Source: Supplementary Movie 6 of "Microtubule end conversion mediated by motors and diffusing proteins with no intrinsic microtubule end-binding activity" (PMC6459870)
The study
The authors work with purified proteins, without cells. They put the plus-end-directed kinesin CENP-E (truncated, motor domains) and kinetochore microtubule-binding proteins such as the Ndc80 complex on microbeads fixed to a coverslip, and test how microtubules interact with them.

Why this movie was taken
It is the test with dynamic microtubules. Beads about 1 µm wide carry GFP-tagged CENP-E and Ndc80 (green; yellow where it overlaps red). Red is HiLyte647 on GMPCPP-stabilized microtubule seeds made from bovine tubulin. The seeds were first allowed to glide on the beads; the movie starts after unlabelled soluble tubulin (about 6 µM) and GTP are added. Unlabelled tubulin cannot be seen, so any microtubule part made of it is dark. Single merged panel, epifluorescence, 32 °C. The methods give 60 frames per min for this assay; playback is 30 times real speed; no clock is printed. Scale bar 3 µm.

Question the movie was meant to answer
How do the labelled microtubule segments behave relative to the bead once soluble tubulin is present?

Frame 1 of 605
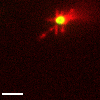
The bead is a stripped-down kinetochore surface: it carries CENP-E motor domains, which step toward microtubule plus ends, and Ndc80, which binds the microtubule wall without stepping. Because the bead is fixed, walking motors should drive a microtubule past it minus end first, until the bead reaches the plus end. There, the motor alone would tend to run off, whereas Ndc80 may help keep the end attached. Soluble tubulin and GTP now make these ends dynamic. If the bead holds a growing plus end, new unlabelled polymer should appear between bead and seed and carry the stable GMPCPP seed outward; shortening should draw it back. Continued gliding or release would look different.

At this moment the bead has captured several seeds, which radiate from its GFP-marked surface like a small aster, most with HiLyte647 signal reaching close to the bead. On one side they crowd into an unresolved, partly blurred mass, probably including out-of-focus microtubules. One labelled segment lies about 3 µm from the bead centre, with a shorter one nearly in line closer in. The dim stretches could be unlabelled lattice that has already grown, but separate seeds or tilt out of focus could look the same. A single frame shows neither polarity nor growth.

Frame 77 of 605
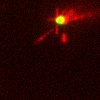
The bead now appears to be holding a microtubule end that is growing by adding unlabelled tubulin. One short HiLyte647 seed, initially almost touching the bead, moves fairly steadily outward by about 1.2 µm in roughly 76 s, perhaps slowing near the end. It leaves a dark gap of over 1 µm yet stays nearly aligned with the bead, so invisible lattice probably tethers it; a freed seed should diffuse away quickly. At about 1 µm/min, it moves at a pace typical of plus-end assembly and far slower than usual CENP-E gliding. CENP-E probably keeps walking toward the receding plus end while Ndc80 helps retain it, but slow, hindered gliding cannot be excluded.

The long microtubule beside it also moves outward, by roughly 0.5 µm, but faint label still runs inward along it, so the earlier dim stretch was at least partly labelled lattice. Neighbouring seeds barely move, ruling out drift; they may be bound sideways or not growing.

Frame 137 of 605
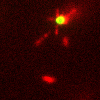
The bead still seems to hold the end of the short seed's microtubule, but the seed now recedes more slowly, by about 0.4 µm in 60 s. The small outward shifts all run the same way with no pull-back, so the hidden polymer probably keeps lengthening with no lasting shortening. Slower growth or brief pauses could explain the drop in pace, as could the microtubule tilting, which would shorten its projection and also suit the fading label. CENP-E gliding normally covers micrometres in this time, so this crawl fits an end-limited attachment better, though it does not prove one.

The long microtubule's labelled stretch also shifts outward, by about 0.5-0.6 µm, at least keeping pace with the short seed, and its label beside the bead becomes fainter, as if unlabelled lattice were being added there too. On the crowded side, one long microtubule fades from view early on, either released or swung out of focus. The bright seed or bundle between 8 and 9 µm away appears within the last few seconds, so it probably drifted in from solution rather than being pushed out by growth.

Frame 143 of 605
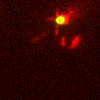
The bead keeps hold of its microtubules, and over these 6 s they show thermal pivoting rather than measurable growth. The short seed swings sideways by about 0.3 µm while its distance from the bead stays nearly constant, as expected if an unlabelled stretch tethers it to the bead. Its label also sharpens, so tilt or focus probably contributed to the earlier fading. The long microtubule likewise swings a few degrees and dims without a clear radial shift, probably by tipping out of focus. At roughly 1 µm/min, growth would add only about 0.1 µm, too little to separate from this wobble.

The bright distant seed or bundle leaves its place, and a blurred, then sharp segment turns up beside the short seed, about 5 µm away. If it is the same object, it is free and diffusing, since CENP-E could not pull it from beyond contact. Its rapid tumbling contrasts with the short seed's restrained motion and strengthens the tether interpretation. Whether the newcomer has bound anything is unclear.

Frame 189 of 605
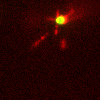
The bead keeps feeding out unlabelled polymer from at least two microtubules at once, as expected if each has its growing plus end held at the bead. The short seed drifts outward by roughly 0.3-0.5 µm in 46 s, with small jitters but no sustained pull-back, so the earlier slowdown was not a lasting stop. The long microtubule comes back into focus, confirming that its dimming was mostly tilt. A bright spot in its label serves as a lattice mark and moves away from the bead by a similar distance, so this is true translation rather than a changing focus. Its detectable label now ends well short of the bead, making an unlabelled inner stretch more likely.

The seed close to the bead stays put, which excludes a shared drift. The bright newcomer is gone within about 8 s, so it never attached stably. Slow, steady separation still favours assembly with end retention by CENP-E and Ndc80, although hindered sliding along already-grown dark lattice would look similar.

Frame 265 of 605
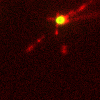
Two microtubules keep lengthening from the bead side, and their similar pace suggests both are set by tubulin addition at ends held by the bead. Over 76 s the short seed recedes by about 0.8 µm, and the bright lattice mark on the long microtubule by about 0.7 µm, both near 0.6 µm/min. Both advance fairly steadily, with no sustained pull-back that would signal a lasting catastrophe. CENP-E gliding would probably be faster and vary with the number of engaged motors, though slow sliding along existing dark lattice is still possible. Either way, the short seed's widening gap must be bridged by polymer absent from the original seed. CENP-E probably follows the receding tip while Ndc80 limits detachment.

The seed close to the bead barely moves, perhaps because its end is blocked or it is bound sideways. On the crowded side, a long microtubule swings in and out of focus from about 25-30 s into the interval and stays sharper over roughly the last 15 s, with a bright segment about 3 µm out. That segment then stays put, so it probably tilted into view rather than being pushed out.

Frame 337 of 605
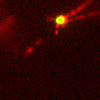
The short seed's microtubule goes through catastrophe and shortens rapidly while the bead keeps hold of its end. For the first 16 s the seed sits about 4.4 µm from the bead centre. It is then at about 3.7 µm, 2 s later at about 1.6 µm, and after another 2 s it has merged with the bead. Covering almost 3 µm in about 4 s means roughly 40 µm/min, as fast as disassembly of bare GDP-tubulin lattice or somewhat faster (the median for extensions on GMPCPP seeds was about 29 µm/min in PMC3260198). The seed travels almost straight in, and a patch of label then stays beside the bead on that side for the remaining 50 s, so release or tilting explains this poorly. CENP-E stepping would push the microtubule outward, so Ndc80 probably helps keep the shrinking end.

The long microtubule does not share the event. Its lattice mark still moves outward by about 0.4 µm, mostly in the first half, so its growth has slowed rather than reversed. Blurred label passing late in the interval is probably a free seed or bundle; the crowded side mainly changes focus.

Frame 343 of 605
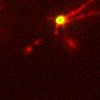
The bead keeps its attached microtubules, with no measurable growth or shortening in these 6 s. The long microtubule swings about 2° while its lattice mark and inner label stay at nearly constant distances from the bead. That is thermal pivoting about a retained attachment; at about 0.5 µm/min, assembly would add only 0.05 µm. The close seed stays put.

A blurred segment appears in the last 3 s, about 3.7 µm from the bead centre and roughly along the line from the bead through the patch of label left by the short seed. It is probably a free seed or bundle drifting through, like the diffuse label that disappears from the far side within 2 s. It is unlikely to be the short seed tilting back, because that seed was drawn in to the bead and its patch is still there. Rapid tumbling would confirm a passing object, whereas a tethered seed would stay radial and at a stable distance.

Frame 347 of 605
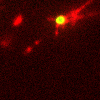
The segment that appeared at the end of the last note behaves as a free seed or small bundle tumbling past the bead. Within about 2 s it turns by about 90° and shifts more than 1 µm, ending about 2.5 µm from the bead centre and lying nearly crosswise to the line from the bead. By the end of the interval it is gone from there. A microtubule held by its end would stay roughly radial and at a stable distance, whereas a micrometre-long free rod can reorient this fast by thermal motion. So it is not the short seed tilting back into view, and the label left at the bead remains the best candidate for that seed.

Blurred label now overlies the microtubules on the crowded side, and a bright seed or bundle appears about 6 µm away on the opposite side. Both are probably passing through, and either could be the tumbling segment.

The long microtubule's lattice mark and the close seed hold nearly constant distances, so the bead retains them through this traffic without measurable growth or shortening.

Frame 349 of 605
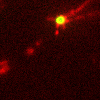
The bead keeps its attached microtubules while unattached ones diffuse past, and 2 s is too short for measurable growth. The long microtubule pivots by about 2-3°: its lattice mark and inner label swing together, while their distances from the bead stay within a few hundredths of a micrometre. Both also dim and blur, probably as the microtubule tips out of focus. This is restrained motion around a held attachment, with no sign of sliding or shortening. The close seed also stays put.

The bright seed or bundle on the far side is gone within 1 s, so it was free. Blurred label then appears micrometres away, which could be the same object or the fainter one that was already drifting there.

The haze over the crowded side clears, leaving the long microtubules and short labelled stubs near the bead in place. The haze was therefore probably a passing object, not label gained by the attached microtubules.

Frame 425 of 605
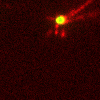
The bead holds a second microtubule end through rapid shortening while another microtubule regrows. The long microtubule adds about 0.2 µm in the first 45 s, then undergoes catastrophe. Over about 8 s its lattice mark falls from 4.9 to 2.3 µm from the bead centre, near 20 µm/min, passing through positions in between. Its two labelled marks swing sideways together but stay 1.3-1.5 µm apart, so the whole seed is being drawn in. After several dim seconds the outer mark reappears about 2.3 µm out, and a bright spot now sits against the bead, in line with it and about 1.35 µm closer in. That spot is probably the seed's inner mark, so shortening seems to have stopped when the stable GMPCPP lattice reached the bead. Ndc80 probably helps retain the shrinking end against CENP-E's outward stepping.

The patch left by the short seed becomes a clear segment and moves outward by about 0.8 µm, mostly in the last 50 s, at near 0.8 µm/min. It probably regrew from the seed's retained end, which supports shortening with retention over release. The outer end of the neighbouring close seed stays put, excluding drift.

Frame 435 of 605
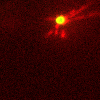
The bead still holds the microtubules around it, and 10 s is too short for clear growth. The label left after the long microtubule's shortening sharpens within 2 s into a short segment that points back at the bead. Its centre stays a little over 2 µm away, with only 0.1-0.2 µm of jitter, whereas a freed seed would tumble out of line in a second or so. The dim stretch between this segment and the bright spot against the bead need not be new lattice: their spacing matches that of the two marks on the long microtubule's seed, so they are probably the outer and inner parts of one seed held against the bead. The microtubule therefore seems to have shortened back to its stable seed without letting go.

The regrowing segment shifts outward by little more than its wobble; at 0.8 µm/min, it should add only about 0.13 µm. The close seed stays put. On the crowded side, a long microtubule pivots a few degrees and dims, probably tilting.

A diffuse glow several micrometres away is gone within 3 s, as expected for a free, out-of-focus bundle. Haze around the bead then probably adds to the attached label's brightness.

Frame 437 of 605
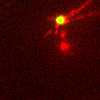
The bead retains its attached microtubules, and 2 s is too short for measurable assembly. A bright, diffuse mass of label appears within 1 s about 3.7 µm from the bead centre, roughly in line with one of the short radiating segments. That segment remains about 2 µm out, so the mass is not the same seed suddenly pushed outward; growth near 1 µm/min would add only about 0.03 µm. The newcomer is probably a free bundle or seed arriving by diffusion, with its rounded outline reflecting defocus or an end-on view. Its near alignment with the attached segment may be chance and does not by itself show a tether.

The close seed stays put, and the other outlying segment shifts by no more than its usual wobble. On the crowded side, one long microtubule sharpens while its neighbour fades, consistent with separate thermal tilting rather than length change. None of this alters the earlier evidence for end retention.

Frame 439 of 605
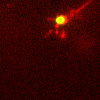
The bead keeps its attached microtubules while the bright newcomer leaves within 2 s, so it was a free seed or bundle and its alignment with the nearby attached segment was chance. That segment stays about 2 µm from the bead centre and still points back at it, so it was neither displaced nor captured by the passing object. This contrast again favours an unlabelled stretch of lattice holding the segment to the bead. A very faint haze now lies about 3 µm from where the newcomer was. It could be the same object, since a micrometre-scale rod can diffuse that far in this time, but its identity is uncertain.

The close seed and the other outlying segment keep their positions, with only patchy changes in label brightness. On the crowded side, the fainter long microtubule fades further, probably by tipping out of focus, while its neighbour stays in place. No growth or shortening is measurable in 2 s.

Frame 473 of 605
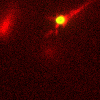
The bead keeps hold of a microtubule end through another catastrophe, pulling its seed back in. The brighter outlying segment first stays a little over 2 µm from the bead centre, drifting outward by at most 0.2 µm. About 16 s into the interval it is still there; by 18 s it has shifted inward by about 0.4 µm, and 2 s later it is nearly against the bead. Covering more than 1 µm in about 4 s means roughly 16-20 µm/min, far faster than the earlier growth and typical of GDP-lattice disassembly. New label then sits against the bead on the same side, where none was distinct before, and stays for at least 13 s.

The intermediate position and retained patch argue against release, as they did in the two earlier returns. Ndc80 probably holds the shrinking end until the stable GMPCPP seed arrives; tilt is a weaker alternative. The close seed and the other outlying segment barely move, so the shortening belongs to one microtubule and is not a shared shift. The diffuse masses farther out are probably free bundles.

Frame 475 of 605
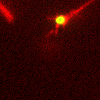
The bead keeps its attached microtubules, and 2 s is too short for measurable growth or shortening. The label left against the bead after the last apparent catastrophe is still there, so the seed has probably been held for at least 13 s. This modestly supports retention of a shrunken end over release. The close seed and the remaining outlying segment also hold their distances from the bead, and a long microtubule on the crowded side sharpens as it comes into focus.

The diffuse mass several micrometres away resolves into a thick, bright rod that has turned by roughly 60-70° and shifted by well over 1 µm, supporting the earlier reading of a free bundle. It neither points at the bead nor keeps a stable distance from it, and thermal motion alone can reorient a free rod of a few micrometres this fast. The faint haze on another side of the bead also shifts and weakens, probably another free object out of focus.

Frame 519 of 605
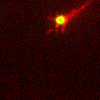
The bead appears to let a shrunken microtubule grow again without letting go of it. The label probably left against the bead by the last apparent catastrophe is only a faint stub at first. It becomes a distinct short segment and creeps outward by roughly 0.3-0.4 µm, mostly in the last 20-25 s. Averaged over 44 s this is about 0.5 µm/min, close to the earlier assembly pace and far slower than typical CENP-E gliding. Tubulin is probably re-adding at the held end after rescue at the stable GMPCPP seed, with CENP-E following and Ndc80 helping to retain the tip. No clear dark gap has opened yet, so a change in tilt could explain part of the shift.

The remaining outlying segment swings and fluctuates by 0.2-0.3 µm with no net outward movement, so its growth may have paused. The close seed's inner label stays put, arguing against drift. The thick rod is gone within 7 s, confirming that it was free.

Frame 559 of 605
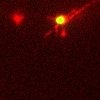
The bead seems to keep feeding polymer into the microtubule it pulled in earlier, supporting rescue with the end still held. Its seed continues outward by about 0.6 µm in 40 s, close to 0.9 µm/min, with no pull-back. Only faint label now lies between seed and bead, so unlabelled lattice is probably being inserted there. Because the seed gets brighter and more compact while its distance increases, tilt may contribute but does not readily explain the steady advance. CENP-E probably keeps walking toward the growing tip while Ndc80 limits detachment, although slow sliding remains possible.

The other outlying segment ends roughly 0.2-0.3 µm farther out, but swings back and forth on the way by almost as much. In the last few seconds the bright spot beside the bead, in line with it, also shifts outward by more than 0.1 µm, which suggests that this seed is starting to grow again, though tentatively. The close seed stays in place, arguing against drift, and the crowded microtubules mainly pivot. A bright, diffuse mass appears in the last 7 s more than 5 µm away, well beyond the bead's reach, and is probably another free bundle.

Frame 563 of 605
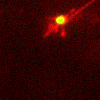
The bead keeps its attached microtubules while a free seed or bundle diffuses close to it; 4 s at 0.5-0.75 µm/min would add only about 0.05 µm of polymer, too little to detect. The bright mass beyond 5 µm leaves its place within 1 s, when a faint glow lies about 1.5 µm nearer the bead. Three seconds later, blurred label fills the space between the close seed and the outlying segment. These could be one object, since a micrometre-scale rod can diffuse this far, but the path is not followed.

This extra label cannot come from assembly, because the soluble tubulin is unlabelled. The outlying segment also brightens while its outer end stays in place, probably through overlap with the newcomer, a return to focus, or both. Whether CENP-E or Ndc80 has captured the newcomer is unclear; staying there would support binding. The rescued seed keeps its distance, and the crowded-side microtubules sharpen, probably by tilting into focus.

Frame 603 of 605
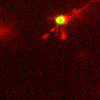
The bead ends the movie still holding several microtubules and apparently feeding out unlabelled lattice. The rescued seed moves another 0.2-0.3 µm outward in 40 s, about 0.4 µm/min, with no pull-back. The blurred newcomer largely clears within 7 s, so most of its label was not captured.

As it clears, the bright spot that lay beside the bead separates from the close seed and moves outward by 0.5 µm or more, quickly at first and then near 0.5 µm/min. The outlying segment ahead of it advances too, by about 0.2 µm, mostly early. The pair ends about 1.35 µm apart and in line, the same spacing as before either moved and much like the two marks on the long microtubule's seed. The spot is therefore probably that seed's inner mark, and the long microtubule is growing again from an end the bead never released. Their gap looks wider for a few seconds in between, when the spot overlaps other label beside the bead, so a separate seed is not fully excluded.

The close seed's faint label stays put, excluding drift, while the crowded microtubules pivot and dim. Across the movie, slow advance and abrupt return favour dynamic ends retained by CENP-E and Ndc80, although polarity and the dark lattice are never seen directly.

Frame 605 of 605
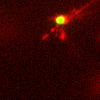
The bead keeps its attached microtubules to the end of the movie, and 2 s is too short to measure growth: at about 0.5 µm/min, assembly would add less than 0.02 µm. The rescued seed swings sideways by about 0.1 µm at a nearly constant distance from the bead, which is thermal pivoting around a held attachment. The outlying segment and the compact spot between it and the bead shift by no more than their usual wobble, so the spot is still retained but its growth can be neither confirmed nor excluded. On the crowded side, a long microtubule sharpens without moving outward, probably by tilting into focus.

A diffuse glow more than 5 µm from the bead largely disappears within 1 s, as expected for a free bundle leaving the focal depth. The faint haze that ends up at the far edge of the field is probably another free bundle, since it lies too far away to be the same one.

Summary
The fixed bead holds microtubule ends while they exchange tubulin. CENP-E presumably steps toward each plus end and Ndc80 helps prevent release. Unlabelled polymer added at the bead pushes the stable seed outward, and its loss brings the seed back.

From 0 to 264 s, the short seed's microtubule and the long microtubule moved out about 2.8 and 2.4-2.5 µm (about 0.6 µm/min). The short seed reached 4.4 µm from the bead centre and was drawn in within about 6 s (280-286 s). The long microtubule kept growing, more slowly, then returned over about 8 s from 396 s, stopping with its seed against the bead.

The short seed's microtubule regrew to just over 2 µm, returned again at 454-460 s, and advanced a third time. The long microtubule's seed waited about 140 s, then moved out by about 0.9 µm from about 552 s. Other seeds hardly moved, and free bundles drifted past.

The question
The labelled segments move slowly away from the bead, return quickly, then move away again, staying roughly radial. This is expected if the bead holds growing and shortening ends.

The movie answers most of it. Outward motion and the dark gap are clear (frames 1-265), with neighbouring seeds as a drift control. All three returns (frames 281-287, 397-415 and 455-461) show positions in between and leave label at the bead, so release or tilt explains them poorly. Their pace, about 15-40 µm/min, brackets the median of about 29 µm/min for GDP extensions on GMPCPP seeds (PMC3260198). In the high-magnesium companion, Supplementary Movie 7, outward motion is faster and returns are just as abrupt, which favours assembly over slow sliding. Polarity and the dark lattice are never seen, and seed identity is inferred across short dim phases. With one bead and no Ndc80-free control here, each protein's role remains an inference.

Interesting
1. Some seeds, including the close seed, neither glide nor separate for 10 min beside active ones. Ndc80 may brake side-bound lattice, or their ends may be blocked. The immobility is clear, the cause a guess. Polarity-marked seeds and different CENP-E:Ndc80 ratios would test it.

2. Regrowth is not immediate once a seed is back at the bead: the waits are about a minute, about 30 s and about 140 s. Free GMPCPP seeds took a median of 27 s to regrow (PMC3260198), so the bead may hinder tubulin addition, or this may be chance with three events. The waits are clear, the cause a guess. Free seeds in the same chamber would be the control.

3. The final compact spot and outlying segment are probably the inner and outer marks of the long microtubule's seed. They lie about 1.35 µm apart before and after the last advance, both moved about 0.9 µm, and the spot brightened at the bead as the long microtubule came back. Confidence is fairly high, though their gap looked wider for a few seconds. If so, two seeds each went out, back and out again, out of step. Uniquely marked seeds would decide.

